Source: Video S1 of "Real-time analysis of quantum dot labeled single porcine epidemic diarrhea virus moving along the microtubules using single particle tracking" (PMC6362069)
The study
The authors label porcine epidemic diarrhea virus (PEDV, an enveloped pig coronavirus; attenuated strain CV777) with quantum dots by copper-free click chemistry, and follow single virus particles in live Vero cells to study how they behave in relation to microtubules during infection.

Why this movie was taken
It is the wide view from the live tracking experiments; a separate movie enlarges one virus selected from it. Vero cells were transiently transfected to express EGFP-labelled microtubules (green). After 24 h they were incubated with quantum-dot-labelled PEDV (red) for 30 min at 4 °C so that virus could attach, then imaged at 37 °C with 5% CO2 on a fluorescence microscope. Yellow is red and green overlap. Single merged panel, 9 frames, 4 s apart, clock printed from 0 to 32 s. No scale bar is visible in the frames shown. A white circle is drawn around one red particle; it probably marks the selected virus, but the text does not explain it.

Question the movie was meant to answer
How do individual labelled virus particles behave over time relative to the microtubules, and do their position and speed change?

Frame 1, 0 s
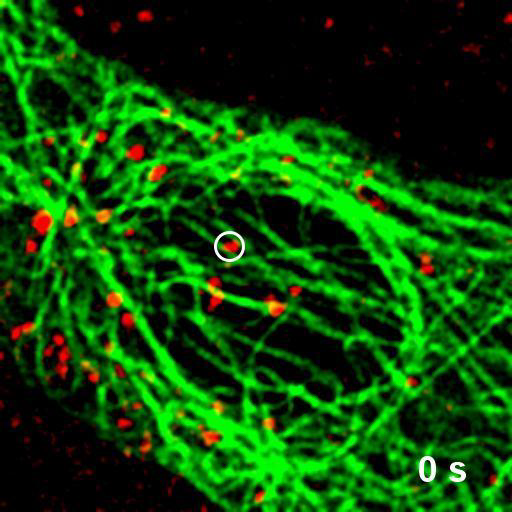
A Vero cell's microtubules serve as tracks for cargo: dynein typically carries vesicles toward the minus ends, usually gathered near the nucleus, and kinesins carry them outward. Enveloped coronaviruses such as PEDV often enter by endocytosis, so a moving virus is probably riding inside a vesicle rather than gripping the track itself. Binding at 4 °C lets virions attach while blocking uptake; at 37 °C, endocytosis and motors resume. The movie asks whether single virions then move along microtubules, and whether their speed changes.

The EGFP-labelled network is intact. Thick bundles skirt a large oval area crossed by finer filaments, probably the nucleus with microtubules passing above or below it. Filaments radiate from a focus beside it, a likely organizing centre, though a second dense convergence lies at the opposite edge. Quantum-dot-labelled virus is already spread over the cell, with several large spots at that focus. This could mean that inward transport has begun, but one frame cannot show it, and the time since warming is unknown. Large spots may be clustered virions or loaded endosomes. The circled particle lies over the nuclear area, partly overlapping a thin microtubule. Overlap in projection does not prove attachment, and signal outside the cell is probably virus or free dots stuck to the glass.

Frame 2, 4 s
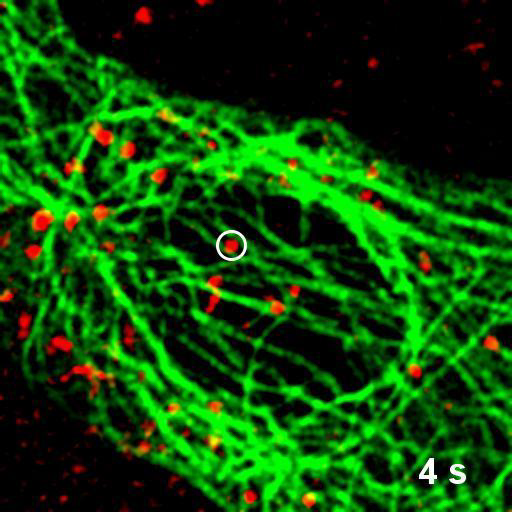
Virus in this cell behaves in at least two ways over the same 4 s. Virions above the nuclear area barely move: the circled particle shifts by less than its own width, and its neighbours on the fine filaments hold position. The three large spots at the microtubule focus also stay put, as expected for virus that is tethered, paused or already delivered there.

Virus in the cytoplasm around the nucleus is more dynamic. Two spots beside the thick bundle leaving the focus are gone from their places, with only a fainter, elongated signal nearby, and the cluster near the cell edge rearranges. Motor-driven vesicles commonly travel about 1 µm/s, so several micrometres could pass between frames. Directed transport is plausible, but focus changes or quantum-dot blinking could also explain losses, and identities cannot be matched securely.

Many spots outside the cell also changed, so fewer are firmly stuck to glass than I suggested.

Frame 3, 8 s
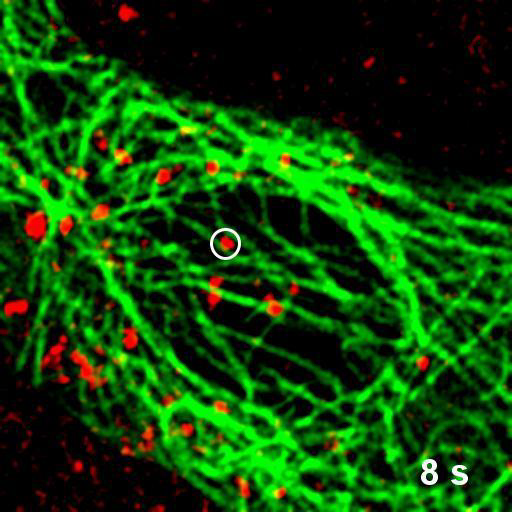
Virus over the nuclear area remains almost immobile, but the circled particle creeps slightly toward the microtubule focus, still by less than its own width, while its neighbours shift even less. This is far slower than a sustained motor run. A vesicle tethered to a filament, or making brief steps between pauses, would fit, and so would the filament carrying it sideways, since parts of the network also bend and rearrange over these 4 s.

At the focus, one spot is lost from just below the largest, which looks bigger. Two virus-loaded endosomes may have come together there, but fusion is not resolved. The cluster near the cell edge keeps breaking up and re-forming, and its spots cannot be matched individually.

Beside the thick bundle, the faint signal is now a bright, compact spot in almost the same place. That weakens my transport suggestion there: focus change, blinking or local regrouping now seems likelier.

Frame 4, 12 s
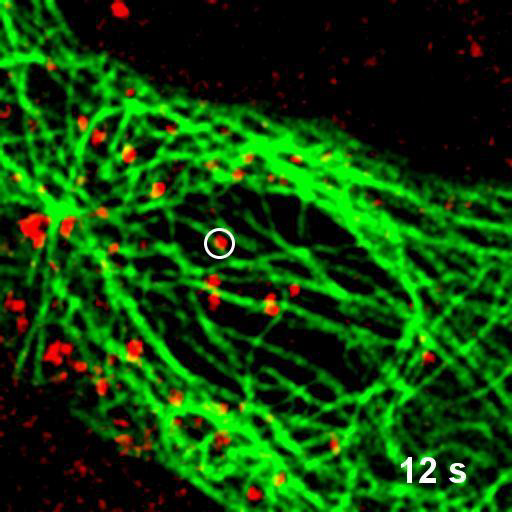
The circled virus is still being drawn slowly toward the microtubule focus. Over these 4 s it moves about half its own width, again in the inward direction, while the virions on neighbouring filaments scarcely shift. Two successive steps the same way, not shared by its neighbours, argue against drift of the whole cell and fit short dynein-driven steps with pauses. Local bending of its filament could still carry it.

Other virus does not follow a common inward route. The spot beside the thick bundle shifts nearly its own width away from the focus and now overlaps a filament at its edge, whereas one above the nuclear area moves slightly inward. Vesicles often carry both dynein and kinesin, so opposing directions are plausible, but single displacements do not prove transport.

Near the cell edge, the elongated cluster separates into a compact clump and discrete spots. At the focus, a lobe reappears beneath the largest spot, which weakens my fusion suggestion; closely packed endosomes or clumped virions now seem likelier.

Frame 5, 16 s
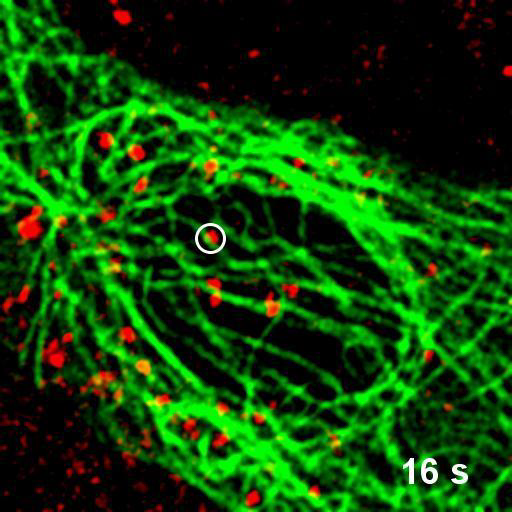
The circled virus is speeding up. It makes its longest step yet, about three quarters of its own width and again toward the microtubule focus, after moving less than half its width in each earlier interval. The paired virions nearby on the filaments hardly move, so drift of the whole cell cannot explain it. Its edge nearest the focus now overlaps a thin filament more strongly than at any earlier time, and that filament leads on toward the mesh beside the focus. Three steps in the same direction, with a filament extending ahead, strengthen the case for a vesicle pulled by dynein in bursts, although filament bending is not excluded and the average remains slow for motor transport.

Between the nuclear area and the focus, another spot probably advances inward by more than its width, while two spots above it shift slightly outward. Position along the network therefore does not set one common direction. Beside the thick bundle, one spot now lies nearer the focus and another farther away, so I cannot tell whether the outward movement I reported continued or reversed.

At the focus, the smaller large spot shrinks, and the lobe on its larger neighbour is now on the opposite side. These closely packed endosomes or clumped virions are probably regrouping or shifting in depth.

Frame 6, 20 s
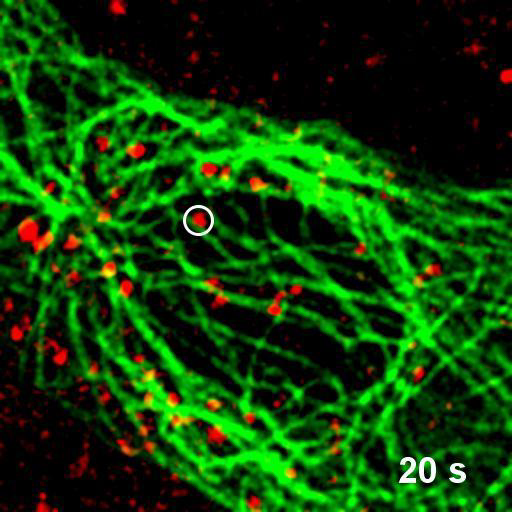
The circled virus speeds up again, covering about one and a half times its own width, its longest step so far. It moves obliquely nearer the microtubule focus, and its path runs close to a thin filament that now trails behind it through roughly its former position. Movement along a filament is harder to explain by sideways bending, so a motor-driven vesicle, probably pulled by dynein after slower, interrupted steps, becomes likelier. Sliding of the filament itself remains possible. The virions lower on the nuclear-area filaments still barely shift, although one touching pair dims and separates slightly, so this acceleration is local to one cargo.

Several compact virus spots now show just below the focus, where signal was faint 4 s earlier. One overlaps the thick bundle, and a similar spot several widths farther out along that bundle is gone. Fast inward runs would explain this, but so would different virions coming into focus. The smaller large spot is missing from its place beside the focus, while one of the new spots lies more than a width farther out, so outward departure is also possible. The largest spot's lobe has switched sides again, as expected for neighbouring endosomes or clumped virions jostling rather than fusing.

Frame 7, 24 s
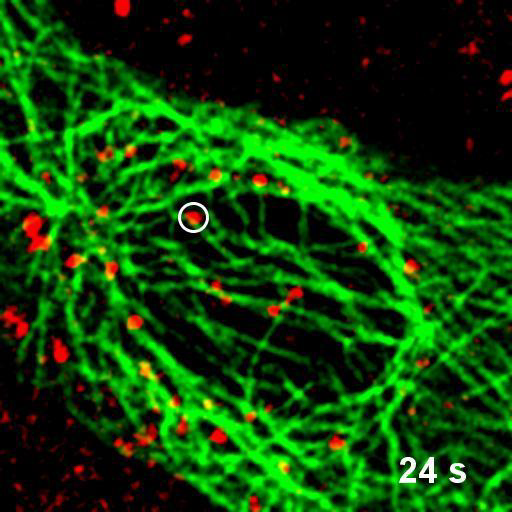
The circled virus has slowed sharply. After its fastest step it advances less than half its own width, still toward the microtubule focus, and its lower edge now overlaps the end of the thin filament that trailed behind it. Vesicles commonly pause when motors detach, oppose one another or meet an obstacle, so this fits a burst followed by a return to creeping without losing direction. Which cause applies here cannot be seen, and slow filament sliding remains possible. The virions lower on the nuclear-area filaments again hardly move.

Beside the thick bundle, the spot that appeared nearer the focus is missing, and a similar one lies more than two widths farther out along that bundle. If it is the same virus, my suggested inward run has reversed, as in bidirectional transport by dynein and kinesin; two virions changing focus would look alike. Of the spots that appeared below the focus, one on the bundle stays put, as if parked there, while another may have moved a little over one width outward. Beside the focus, the largest spot and its lobe remain in contact but distinct, again suggesting clustering rather than fusion.

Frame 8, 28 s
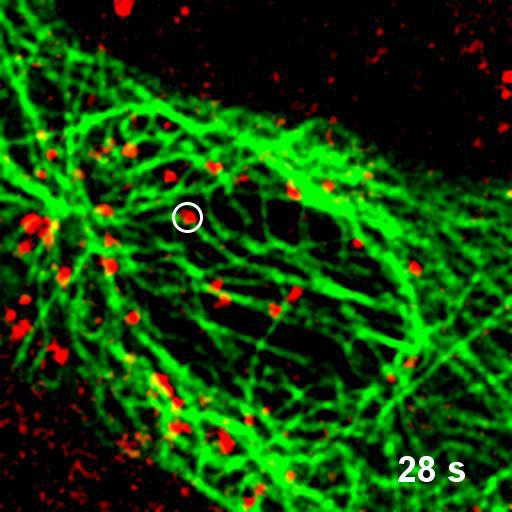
The circled virus keeps creeping toward the microtubule focus at its slower pace, again less than half its own width, so the burst has not resumed. It still touches the end of the thin filament behind it, while the virions lower on the nuclear-area filaments hold position. A vesicle that slows without reversing fits dynein working intermittently under load or loose tethering; slow filament sliding would look the same. A spot above it probably moves inward by slightly more than one width in the same interval, so the two cargoes are not moving in step.

On the thick bundle bordering the nuclear area, a bright spot is gone and another lies nearly three of its widths farther from the focus. Outward carriage by kinesin could explain this, but a fainter spot already lay close to that place 4 s earlier and may simply have brightened. Along the opposite bundle, nearer the cell edge, virus now forms an elongated chain parallel to the microtubules. One end of the chain is a spot that was already there, so several cargoes sharing a track are likelier than one moving during exposure.

At the focus, a discrete spot now lies apart from the touching cluster, further support for clustered cargo rather than fusion.

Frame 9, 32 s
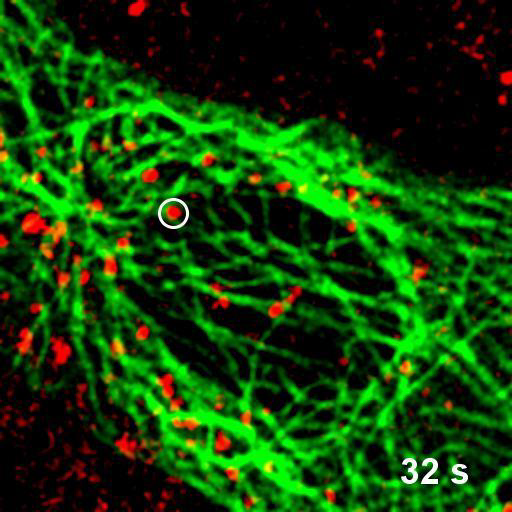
The circled virus picks up speed again, advancing slightly more than its own width toward the microtubule focus after two slower intervals. Its pace therefore went slow, fast, slow and fast without reversing, as expected for a vesicle pulled by dynein in interrupted runs. The spot just above it, if the same one, also shifts inward by slightly more than its own width, while virions lower on the nuclear-area filaments still hold position. That spot was already moving inward while the circled virus crept, so one shared shift of the local network does not explain both well, though it could contribute.

The circled virus now reaches the microtubule mesh beside the nuclear area: its edge nearest the focus overlaps that mesh, while the opposite side is clear. The near end of the trailing filament has faded and frayed, although its farther part persists. That end may have left focus, bent away or depolymerized. Contact with the network is therefore still plausible, but a single track cannot be followed to this position.

Nearer the cell edge, the chain along the bundle begins to resolve into separate spots, favouring several cargoes over one streaking vesicle. At the focus, the clustered signals spread apart, again arguing against fusion.

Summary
Microtubules give cargo tracks between the cell's interior and its edge: dynein generally pulls vesicles toward minus ends, kinesins push them outward. PEDV enters Vero cells by endocytosis and passes through endosomes [PMC7011528], so a moving virion is probably inside a vesicle, although uptake is not shown here.

Over 32 s the circled virion moved about five of its own widths from above the probable nuclear area toward a microtubule focus, a likely organizing centre, without reaching it. It did not measurably move in the first 4 s, crept until 12 s, sped up from 12 to 20 s, fell back to creeping from 20 to 28 s, then advanced again by 32 s, never visibly reversing. Interrupted dynein pulling would fit; sliding or bending of its filament could contribute. Virions lower over the nuclear area stayed within about half a width throughout, so the whole cell did not drift. Along the bundles, spots appeared, vanished and shifted in both directions, without secure identities. At the focus, clustered virus repeatedly regrouped. The network persisted while individual filaments bent or faded.

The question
Partly. The circled virion changes position and speed: it covers about 0.4 of its width between 0 and 8 s, 1.2 between 8 and 16 s, 2 between 16 and 24 s, mostly in the step to 20 s, and 1.6 between 24 and 32 s, mostly in the last step. Virions lower over the nuclear area serve as a stationary comparison.

Its relation to microtubules is less clear. A thin filament leads ahead of it early, overlaps its edge most strongly at 16 s and trails behind it from 20 s; at 32 s its inner edge overlaps the mesh beside the nuclear area. In so dense a network such overlap can arise by chance, and a projection cannot prove attachment. Four-second sampling hides short runs, no scale bar gives true speed, and most other spots cannot be followed. Microtubule dependence and motor identity are untested here; in other work on Vero cells, dynein inhibition or kinesin-1 knockdown slowed PEDV and left more particles motionless [PMC7872075].

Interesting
Neighbouring virions above the nuclear area behave differently: one travels while the paired spots below stay put. The latter may be tethered, paused or still on the cell surface. The contrast is clear, its cause uncertain. Stripping or quenching surface virus, Rab5 and Rab7 markers, and dynein inhibition or nocodazole would separate these.

More virus spots lie just below the focus from 20 s onward, and most at 32 s. Inward delivery could cause this, but so could clusters separating or virus entering focus. Quantum-dot signal outside the cell also rises several-fold over the movie without the stationary virions growing brighter, so a focus shift or more free label is a real alternative. My confidence is low. Fast volumetric imaging with a centrosome marker, counting arrivals and departures, would test it.

A spot above the circled virion probably moves inward from 24 to 32 s, but the two are fast together only in the last interval. Separate motor-driven runs fit this better than one shared shift of the network, though the fading near end of the trailing filament shows that tracks also change or leave focus. My confidence is low to moderate. Photobleached or photoactivated marks on microtubules, tracked alongside virus at higher frame rate, would separate transport from filament movement.

